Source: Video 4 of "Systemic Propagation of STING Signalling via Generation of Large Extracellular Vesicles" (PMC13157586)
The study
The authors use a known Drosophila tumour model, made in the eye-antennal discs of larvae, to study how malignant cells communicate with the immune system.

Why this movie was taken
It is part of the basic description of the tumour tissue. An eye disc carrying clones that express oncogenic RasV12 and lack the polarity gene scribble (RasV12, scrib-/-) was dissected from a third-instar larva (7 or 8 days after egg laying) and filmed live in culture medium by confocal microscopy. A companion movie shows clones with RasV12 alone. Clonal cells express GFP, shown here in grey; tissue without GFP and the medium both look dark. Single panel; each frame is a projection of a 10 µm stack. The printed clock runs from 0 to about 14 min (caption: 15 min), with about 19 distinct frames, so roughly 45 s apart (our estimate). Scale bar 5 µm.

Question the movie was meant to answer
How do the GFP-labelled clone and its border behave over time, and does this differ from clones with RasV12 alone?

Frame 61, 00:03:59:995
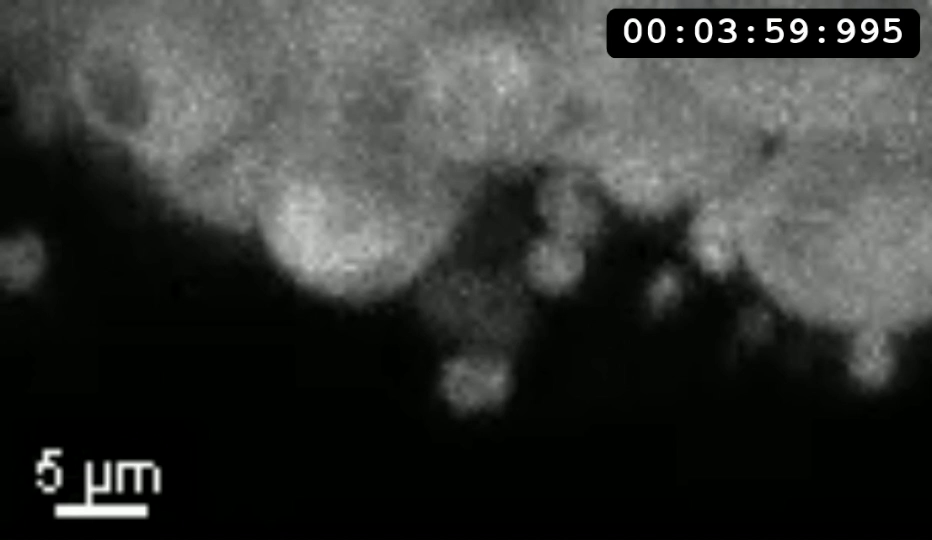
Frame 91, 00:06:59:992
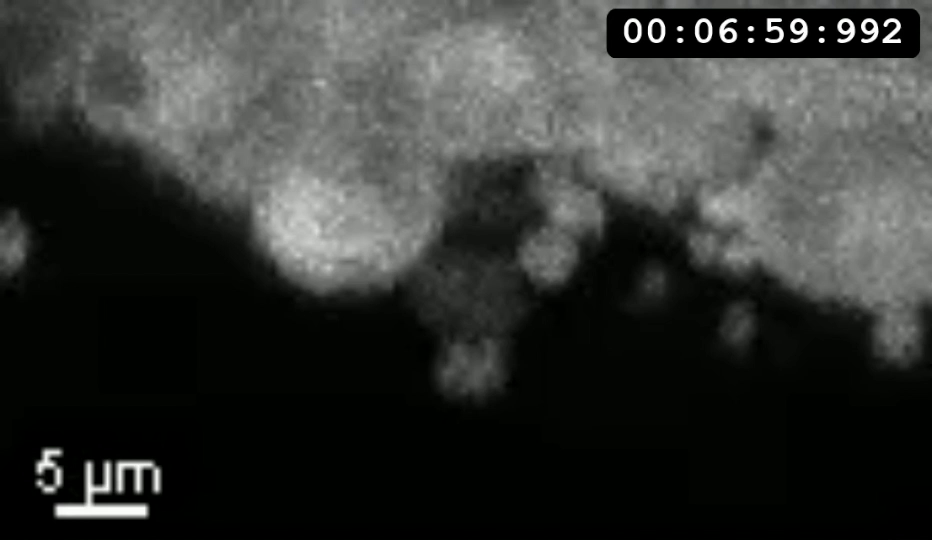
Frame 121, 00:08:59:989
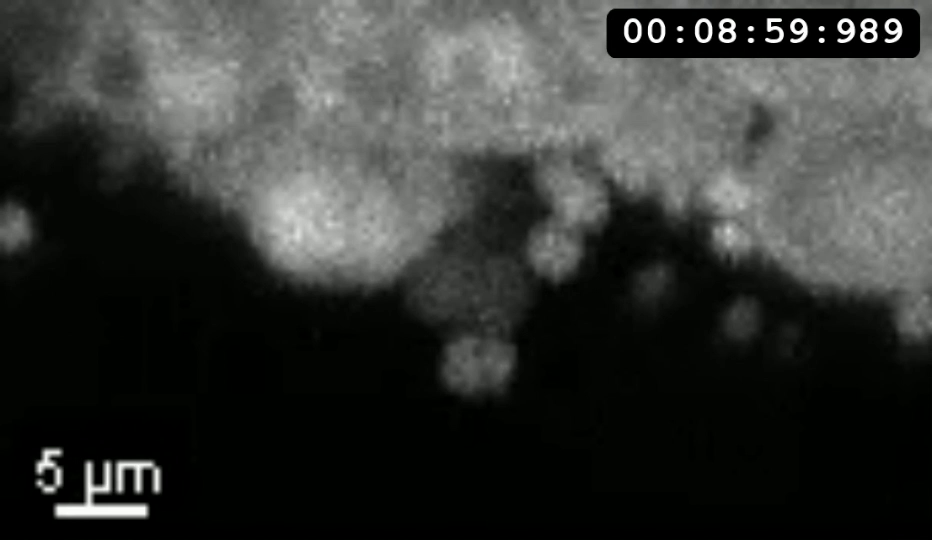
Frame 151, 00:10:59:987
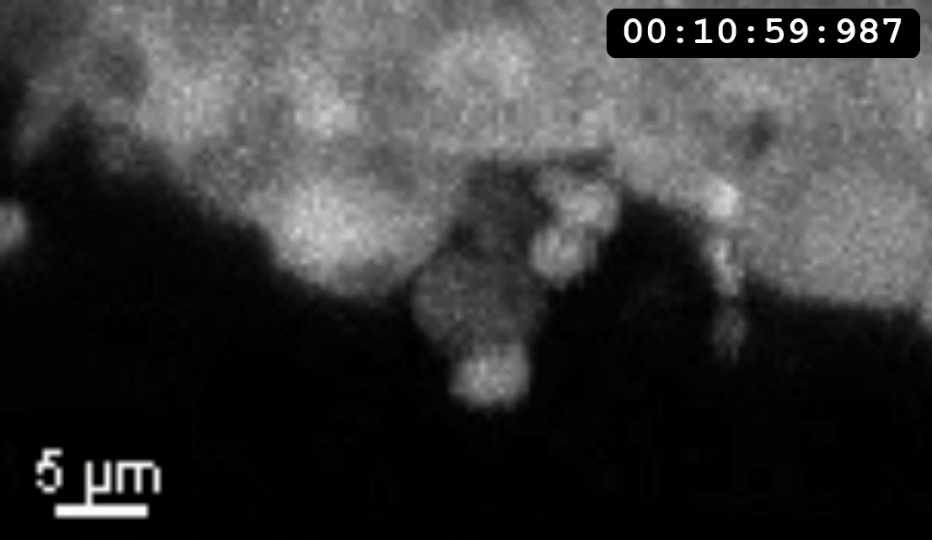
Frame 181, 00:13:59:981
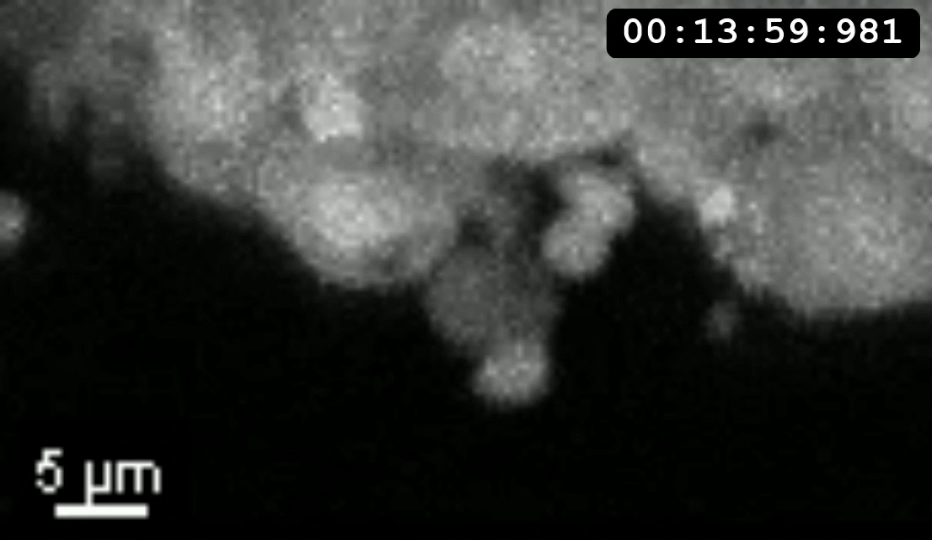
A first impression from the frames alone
One border site repeatedly divides, merges, stretches and takes its beads back. Seen: the knob is notched into two or three lobes (frames 91-119), the lower pair becomes one compact bead (121), that bead elongates into a near-linear chain with an outer body (145-155), and then the middle bead shifts sideways onto the lobe and blends with its border (165-181). This follows the earlier beading at the same notch. Inference: an active site where release and reabsorption compete, with cortical contraction or neighbour engulfment recovering material, would explain reversible steps better than one-way fragmentation. Projection overlap may mimic merging.

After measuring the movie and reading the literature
Beads at tumour edge rearrange; reabsorption not shown
Small GFP-filled beads at the edge of one fly tumour seem to split, merge and sink back into a cell, but two beads are again separate near the end and beads floating free in another movie look similar, so beads shifting and overlapping in a flattened view may explain it; depth was not recorded, so this is untested.

The tests that would settle this claim, namely depth, a membrane marker and bead identity between images, cannot be run on this movie. What follows is one cluster, in 19 distinct images.

Tumour clones lacking scribble and expressing RasV12 carry micrometre-sized GFP-filled beads on their free border. The first reader saw one cluster, beside a rounded lobe, divide, merge, stretch into a chain and be taken back.

The appearances are partly real. At frames 95-115 a top bead sits above two lower bodies; at 125 these look like one compact bead, at 135-145 a longer one, and at 155 a chain pointing to a dim outer body. The last step does not hold up well. Two lower bodies are resolved again at 175 and 185, 2 of the last 3 images. The layout at 175 matches that at 95 (0.91-0.92) far better than that at 155 (0.73). The outer body is never recovered. The inner body has no boundary with the lobe at 185, but it had none at 95 either.

Several measurements are weaker or go the other way. At 165 two bodies are not resolved; 185 shows no clear return of layout; integrated signal is inconclusive because the lobe contaminates it. The lobe edge advances 1.3-1.8 um after frame 125, but only 0.4-1.0 um of this coincides with the supposed return.

In Video 5, same genotype, one cluster already free in the medium also seems to merge, stretch and split, so no neighbouring cell is needed for the appearance. Its signal is not conserved (2,946 then 8,162 between two images, later 6,095-9,032), which fits material entering the imaged depth but does not prove it. RasV12-alone and Sting-knockdown movies show no comparable beads; Video 9 resolves none.

My reading, at about 55%, is that persistent beads rearrange in three dimensions beside a moving lobe. Ordinary retraction of attached blebs, known to take 1-2 min, is close behind at about 30%. True fission or fusion (10%) and engulfment of a released bead (5%) are less likely.

The paper reports shedding and a blebbing edge and shows this field in Fig 1b; return is not discussed in the passages read. The nearest other paper opened states that blebs usually retract and, if released, become vesicles. By eye, Fig 1b's first two stills resemble movie frames in reverse order, a caution about direction. Competing release and reabsorption is not supported by this movie.

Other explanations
(1) Ordinary bleb expansion and retraction by blebs still connected to a cell: about 30%. For: the paper reads edge motion as blebbing; known retraction takes 1-2 min, near the image interval; the inner body is continuous with the lobe in projection. Against: bodies reappear at 175-185 rather than only shrinking. Untested: cytosolic GFP cannot show a neck. (2) True fission and fusion, or a tether that beads and relaxes: about 10%. For: chain at 155, brighter spot at 125. Against: no neck resolved; later two-body layout. A caspase-driven version is disfavoured, since EV number is unchanged when caspases are blocked. (3) Engulfment or reabsorption of a released bead: about 5%. For: no inner boundary at 185. Against: one image; same lack of boundary at 95; outer body never taken back. Whole-field drift, bleaching and blended frames do not explain the sequence.

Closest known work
Nearest: PMC13157586 (source, opened in passages): same beads and dynamic blebbing edge; leaves the return of beads undiscussed. PMC11906356 (opened in passages): says a bleb typically retracts but, if released, becomes a microvesicle or large oncosome; so shedding and retraction as alternative fates are known, in mammalian cells. PMC4632591 (opened in passages): model of bleb retraction, expansion 10-30 s, retraction 1-2 min. PMC12540046 (opened in passages): blebbisomes, about 10 um vesicles that bleb after release; larger, mammalian. PMC4490561 (opened in passages): beads-on-a-string in apoptotic monocytes; similar shape, different cell and cause. PMC10753850 (opened in passages): open questions on bleb scission. What is left as new: only the possibility, unproven here, that one site in a fly tumour takes beads back; no hit in my searches reported it.

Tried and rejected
Phase correlation gave near-zero drift, judged locked to the upscaled pixel grid, and was discarded; template matching and edge positions replaced it, but the big-lobe template was clipped by the image border, so only edge positions are used. Integrated intensity as a fusion-versus-overlap test is inconclusive. Saddle test fails to resolve two bodies at 155 and 165. Video 5 segmentation misses the cluster in frames 8, 12 and 17, where it joins other objects or fades, and its signal is not conserved from frame 9 to 10. Active blebbing of free vesicles in Video 5 was considered and dropped: cluster rotation is enough.

